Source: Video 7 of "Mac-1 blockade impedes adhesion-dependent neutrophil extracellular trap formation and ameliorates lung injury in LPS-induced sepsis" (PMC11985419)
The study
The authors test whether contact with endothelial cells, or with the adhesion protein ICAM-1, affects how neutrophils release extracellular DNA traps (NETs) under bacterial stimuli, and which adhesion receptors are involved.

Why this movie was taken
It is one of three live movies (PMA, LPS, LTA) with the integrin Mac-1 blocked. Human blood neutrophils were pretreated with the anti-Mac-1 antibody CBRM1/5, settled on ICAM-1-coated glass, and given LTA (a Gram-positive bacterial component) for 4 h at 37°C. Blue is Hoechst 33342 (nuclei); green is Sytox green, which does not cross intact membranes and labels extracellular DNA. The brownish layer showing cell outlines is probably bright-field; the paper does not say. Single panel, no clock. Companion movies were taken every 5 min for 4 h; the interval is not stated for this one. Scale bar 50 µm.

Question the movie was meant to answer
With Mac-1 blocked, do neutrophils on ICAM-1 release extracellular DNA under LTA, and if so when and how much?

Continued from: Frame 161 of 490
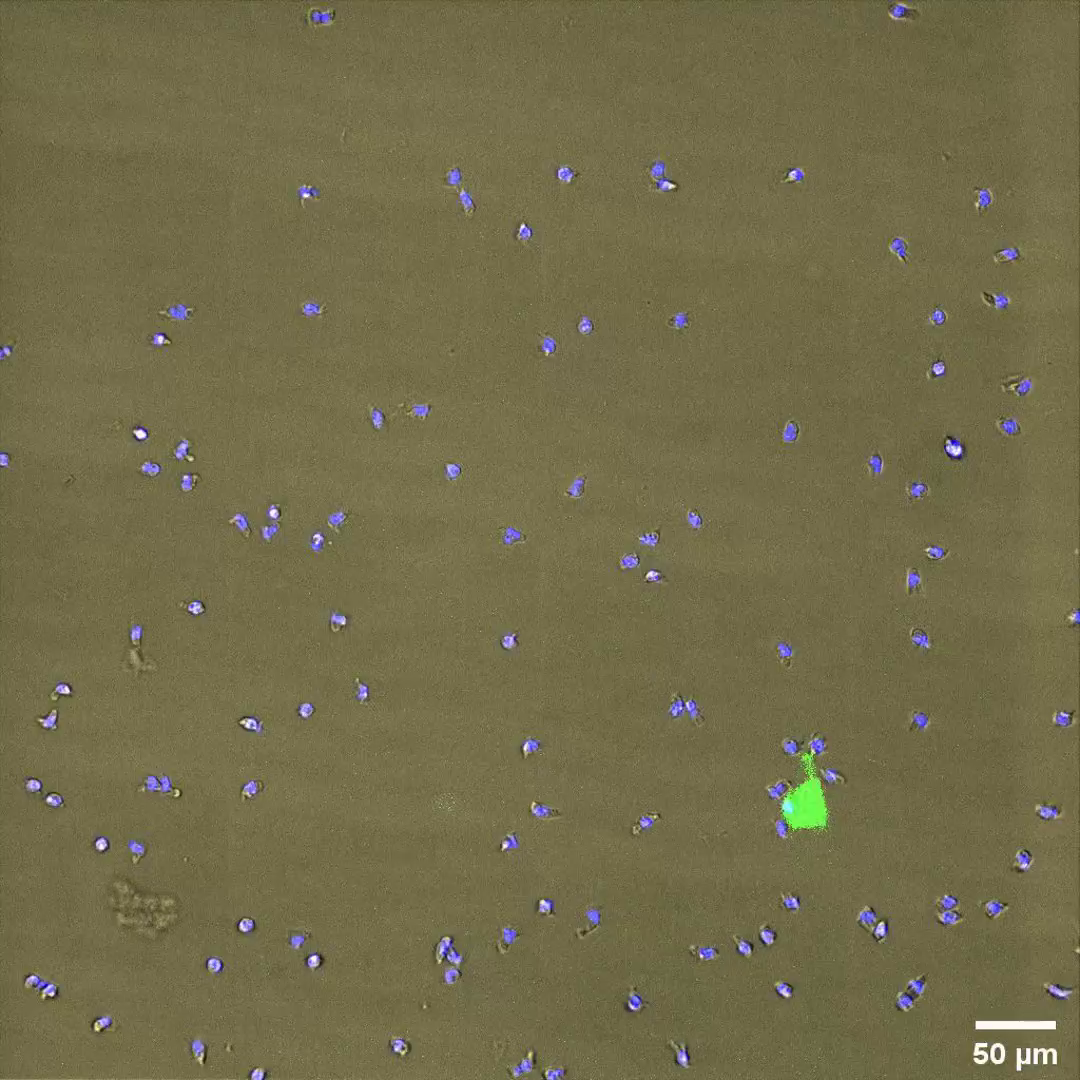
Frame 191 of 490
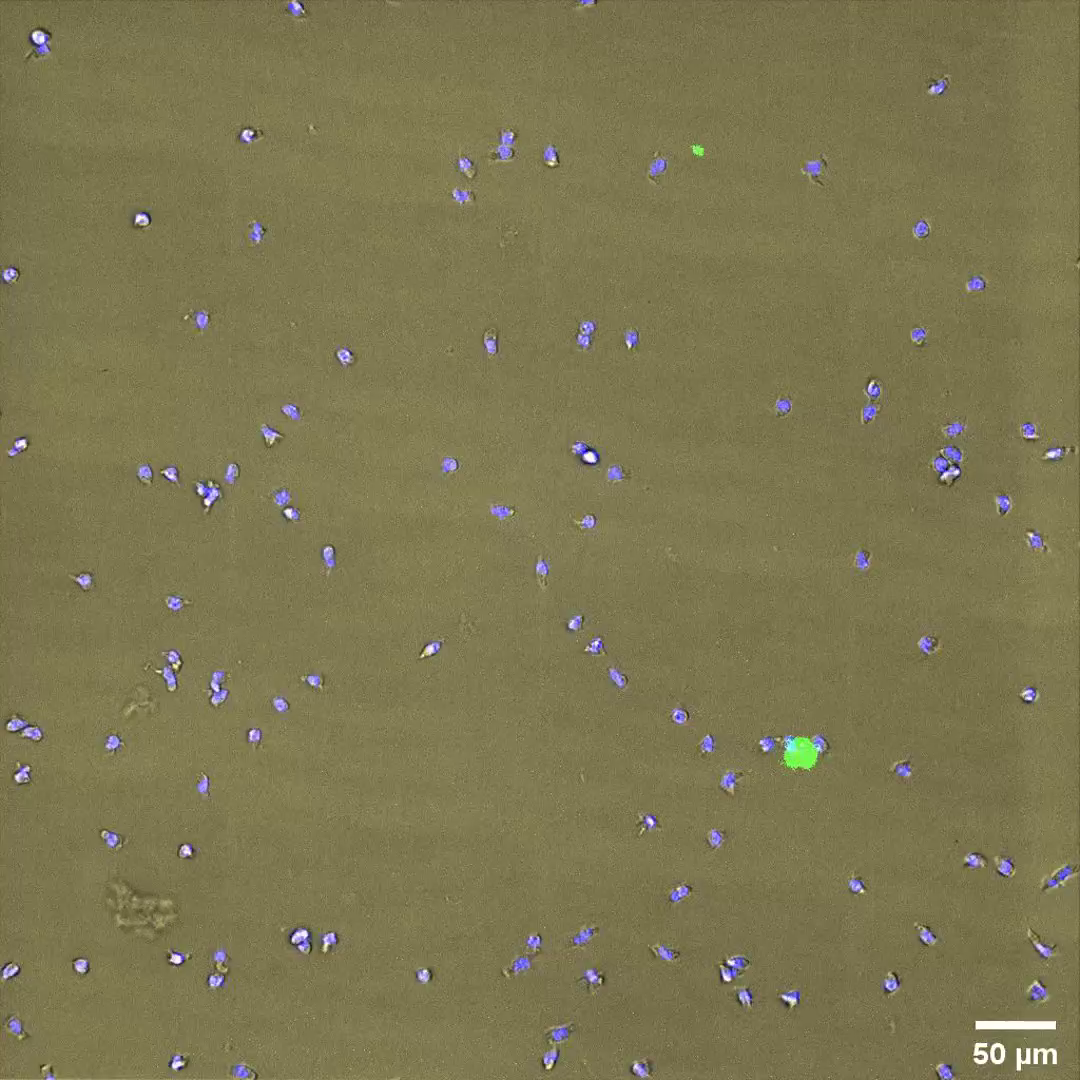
Neutrophils now appear to be stripping pieces from the extracellular DNA body, which shrinks instead of gaining material. Over three new images (to about 95 min if sampling is every 5 min), its strand gives way to a teardrop with a separate Sytox-positive fragment near a neutrophil some 30 µm ahead. The body then becomes bilobed with a small fragment close by, and ends as a compact, round mass about 22 µm across, with no fragment visible. Crawling cells could have torn the strand; recoil or compaction of the rest, and uptake or enzymatic digestion of pieces, could explain the smaller signal, but none is shown directly.

Contacts fall from five or six cells to one or two, then return to about three, so sustained recruitment looks less likely. A loose line of neutrophils leads toward the body, but one image cannot show chemotaxis.

A separate Sytox-positive speck, smaller than a neutrophil, appears near the top without a Hoechst-stained nucleus, so it is probably carried-in debris. Elsewhere, the cells stay motile, with compact, Sytox-negative nuclei.

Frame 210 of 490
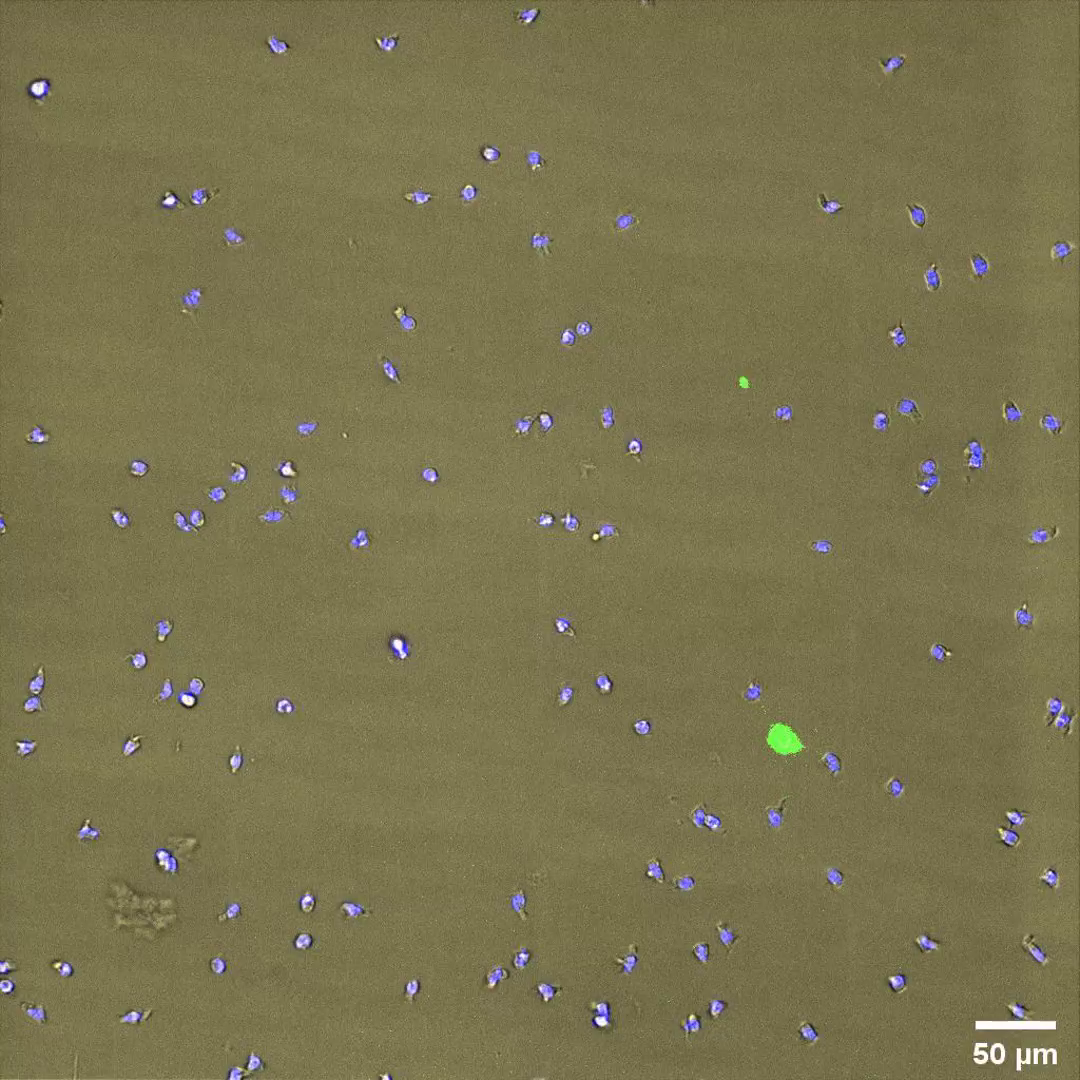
The neutrophils have let go of the extracellular DNA without visibly removing more of it. In the one new image (about 100 min if sampling is every 5 min), none touches the Sytox-positive body and no Hoechst-stained nucleus overlaps its rim, so the cells seen there were visitors. The body has shifted only about 15 µm and keeps a similar area, which gives no support to continued stripping. It is again teardrop-shaped, its tip aimed at a neutrophil about 15 µm away; a strand too thin to see may link them, or the DNA may simply keep the shape of an earlier pull.

If the small Sytox-positive speck is the same one, it has jumped about 150 µm with no cell beside it, probably floating. The body's much smaller shift suggests that it is tethered to the glass or to cells.

The loose line of neutrophils has dispersed, so it was not a lasting stream toward the DNA. The cells remain motile, with compact, Sytox-negative nuclei and no new release.

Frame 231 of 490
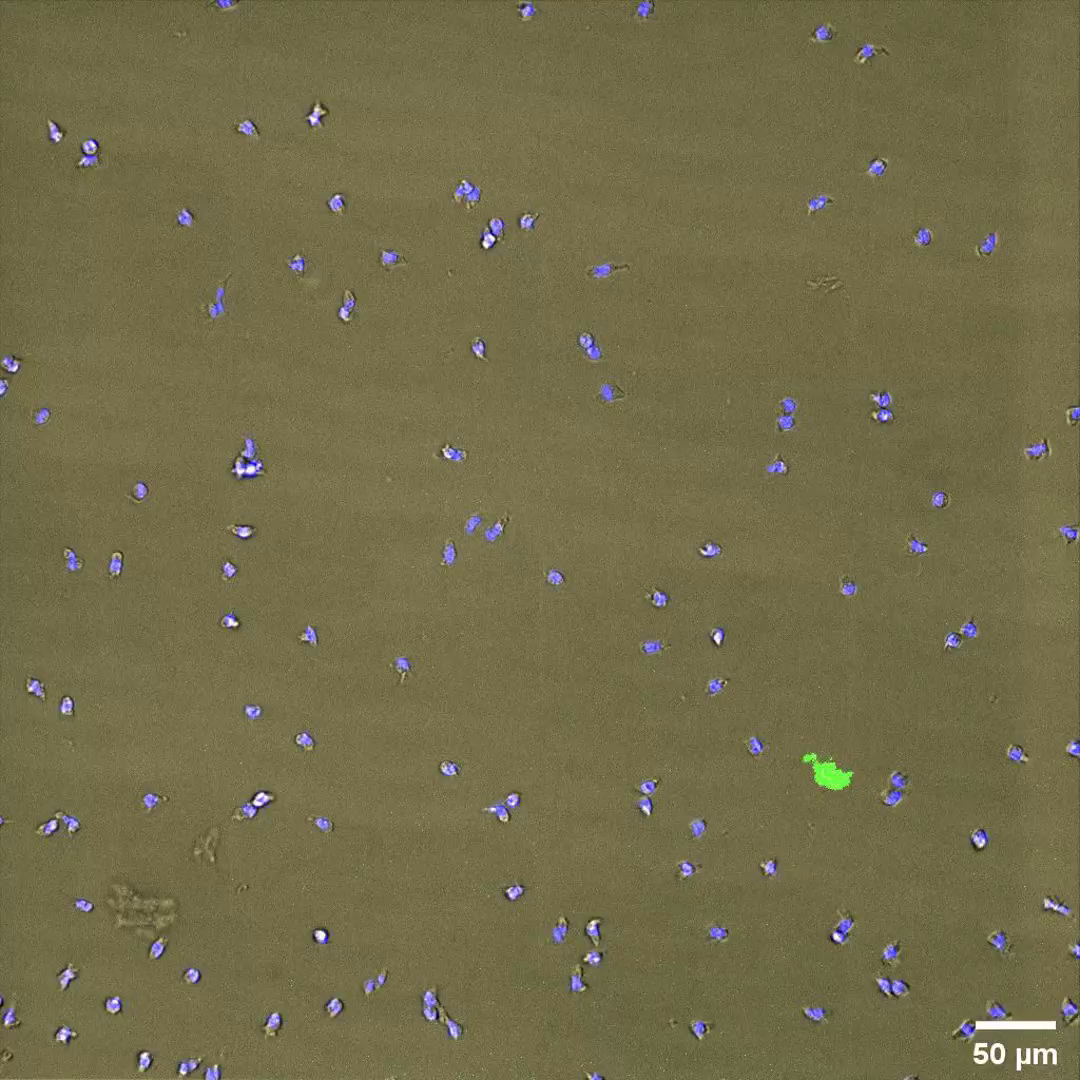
The extracellular DNA now seems to be picking up a floating piece rather than being fed by a new NET. Three new images bring the movie to about 115 min if sampling is every 5 min. The Sytox-positive speck first moves roughly 150 µm toward the main body, stopping about 80 µm short. It then vanishes as a similar-sized piece appears at the body's near edge, where it stays while the body becomes ragged and longer. Sticky chromatin joining on contact would explain this, though the body may have shed the piece while the speck floated away.

The body keeps moving, by about 15, 15 and then 5 µm, with no neutrophil visibly touching it. This weakens my earlier case for towing by attached cells and favours slow drift, although a neutrophil lies just ahead each time and could hold an unseen strand.

The other neutrophils keep crawling with compact nuclei. A tight group far from the DNA lasts two images, still Sytox-negative.

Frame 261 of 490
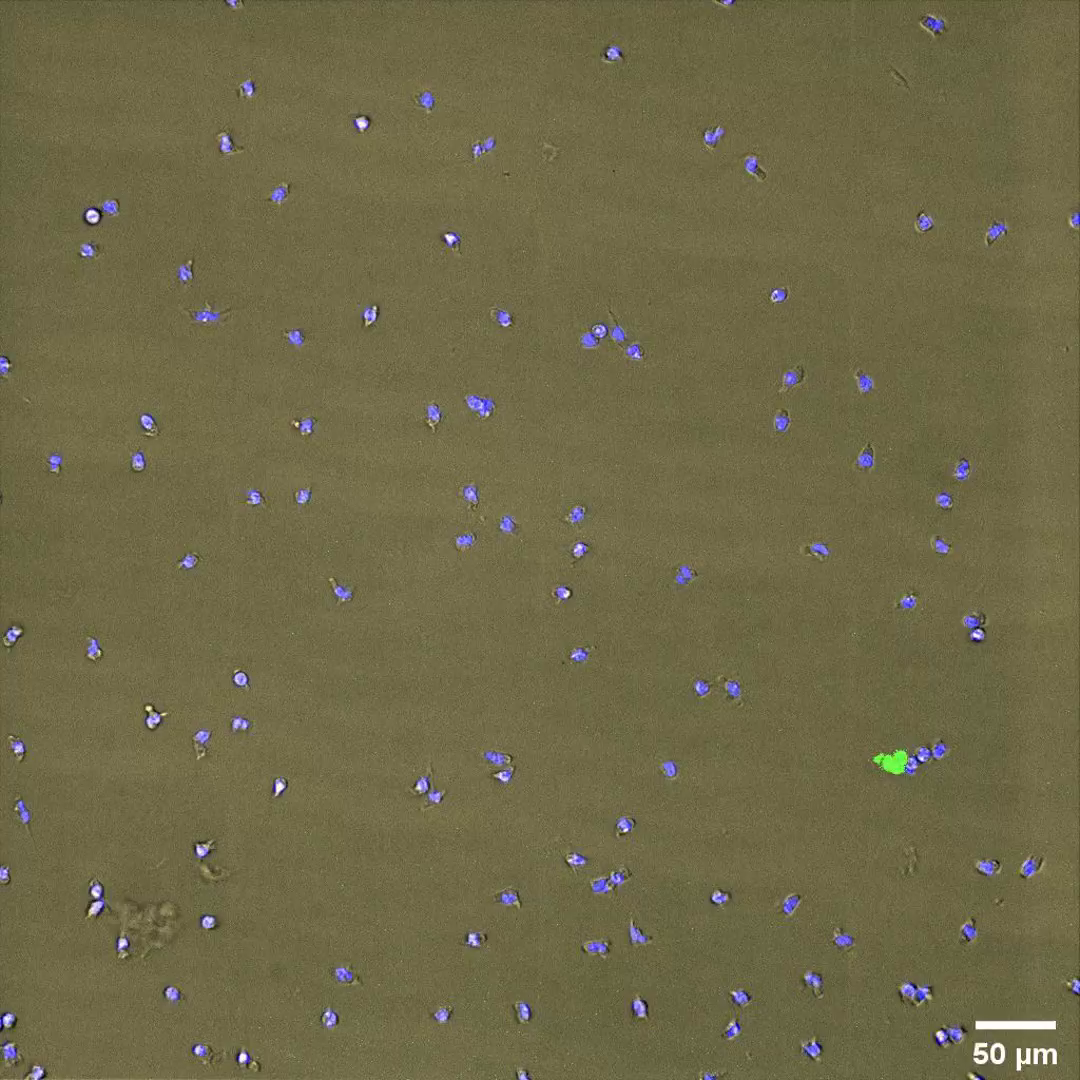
Neutrophils are again attached to the extracellular DNA and are probably hauling it, so my last note discounted towing too far. Three new images (to about 130 min if sampling is every 5 min) show the sequence. First, a neutrophil sits at the end of the small Sytox-positive fragment on the trailing side, while the main body barely moves. Next, that cell and fragment are gone, the body is compact and about 17 µm across, and another neutrophil touches its opposite side. Finally, the body moves about 30 µm toward that side, its fastest step in a while, and ends against a row of three neutrophils with a blunt point trailing.

A crawling cell pulling sticky chromatin would explain this, though drift into nearby cells could too. The fragment may have been carried off, ingested or drawn back into the mass.

The touching cells keep distinct, compact nuclei. Elsewhere neutrophils keep crawling and regrouping, and I see no new DNA release two hours into LTA.

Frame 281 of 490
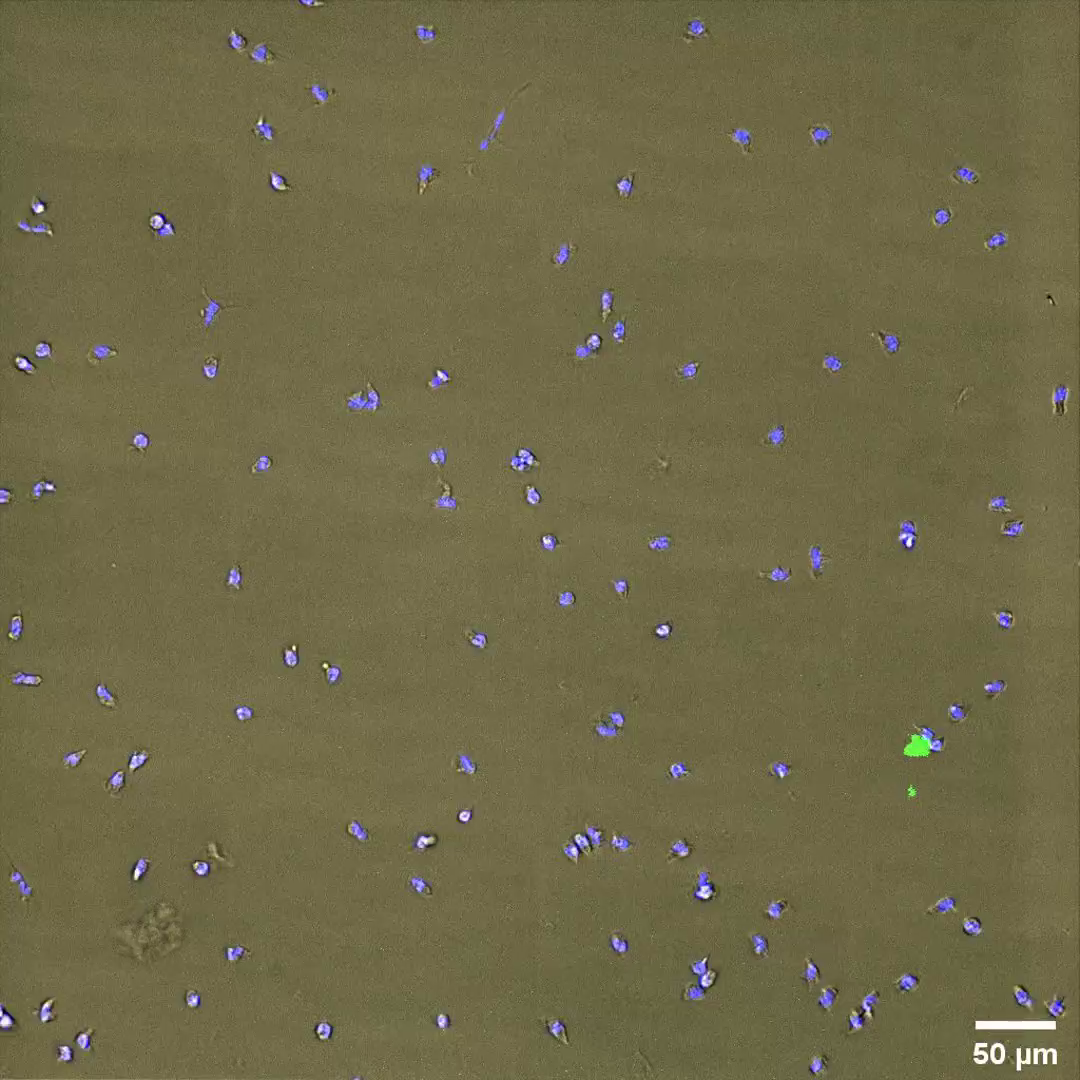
Neutrophils seem to keep pulling the extracellular DNA body while it sheds a piece, so existing chromatin is being redistributed and no new NET is forming. Across two new images (to about 140 min if sampling is every 5 min), the blunt trailing point first narrows into a nearly separate fragment while the main body barely moves. The body then advances about 15 µm toward two neutrophils touching its leading rim, with two more further along the same line. A small Sytox-positive piece now lies roughly 30 µm from the body with no cell beside it. Tearing under traction would explain this, though a floating speck could have replaced the fragment.

Far from the DNA, about five neutrophils cluster and then partly separate, so the gathering again fails to grow. Near the top, one cell is strongly stretched, its Hoechst-positive nucleus drawn out over some 20 µm. With no Sytox signal, this is more likely a nucleus deforming in a cell with an anchored rear than chromatin release.

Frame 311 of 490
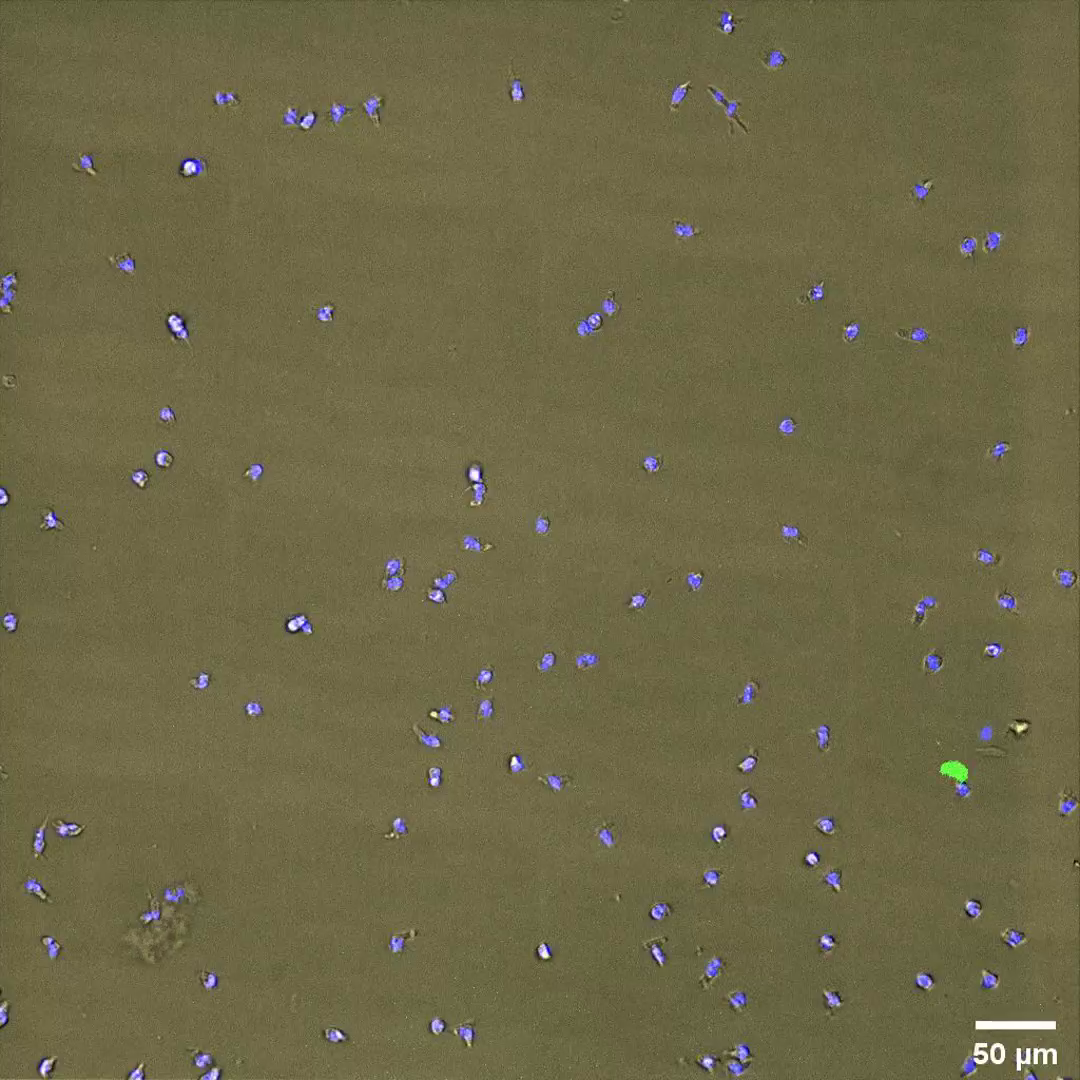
One neutrophil is probably now towing the extracellular DNA body, and no new NET is visible. Three new images (to about 155 min if sampling is every 5 min) show several cells at its leading side, one reaching it by a thin process. Only one neutrophil then stays at the lower rim. The body turns toward that cell and advances about 10 µm per image, with the cell holding the same relative place in the last two, as expected of a crawling cell stuck to chromatin. Slow drift carrying both remains possible. The shed Sytox-positive piece disappears at the first of these images; the mass becomes rounder without clearly growing, so rejoining, uptake or loss are all open.

Above the body, one Hoechst-stained nucleus is now smooth and oval, with no matching cell outline. Early decondensation is possible, but it is Sytox-negative and displaced outlines lie nearby, so a loose cell moving between exposures or out of focus is likelier. Other neutrophils keep crawling with compact nuclei.

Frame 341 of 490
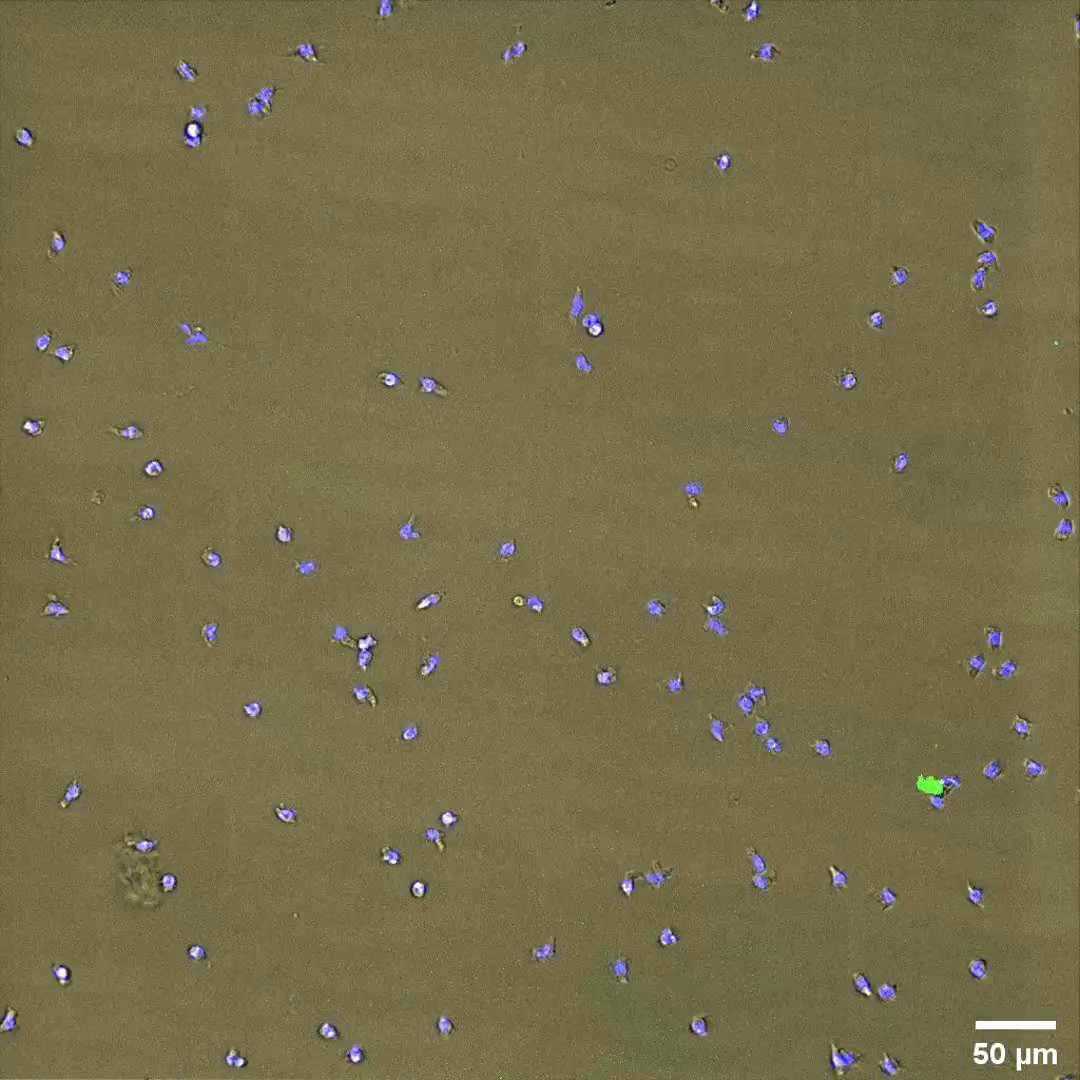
Neutrophils still cling to the extracellular DNA, but they no longer carry it steadily along one path, and no cell visibly makes a NET. Over three new images (to about 170 min if sampling is every 5 min), two cells first border the body as it moves about 10 µm. It then backs up by about 7 µm with a Hoechst-stained nucleus overlapping its opposite rim, and continues that way by nearly 20 µm. That last step heads toward the side where the overlapping nucleus had been, which fits a pull from that cell, but both contacts visible at the end lie behind or below the body. Handover between cells is therefore likelier than towing by one; drift or a cell hidden underneath remains possible. The Sytox-positive area does not grow.

The smooth oval nucleus is gone, leaving no Sytox signal, which favours a loose cell over early NET formation.

The rough, Sytox-negative patch also changes outline and moves roughly 30 µm beside neutrophils, further than its earlier shifts. It may be debris or platelets being pulled. Its different direction from the DNA argues against whole-field drift.

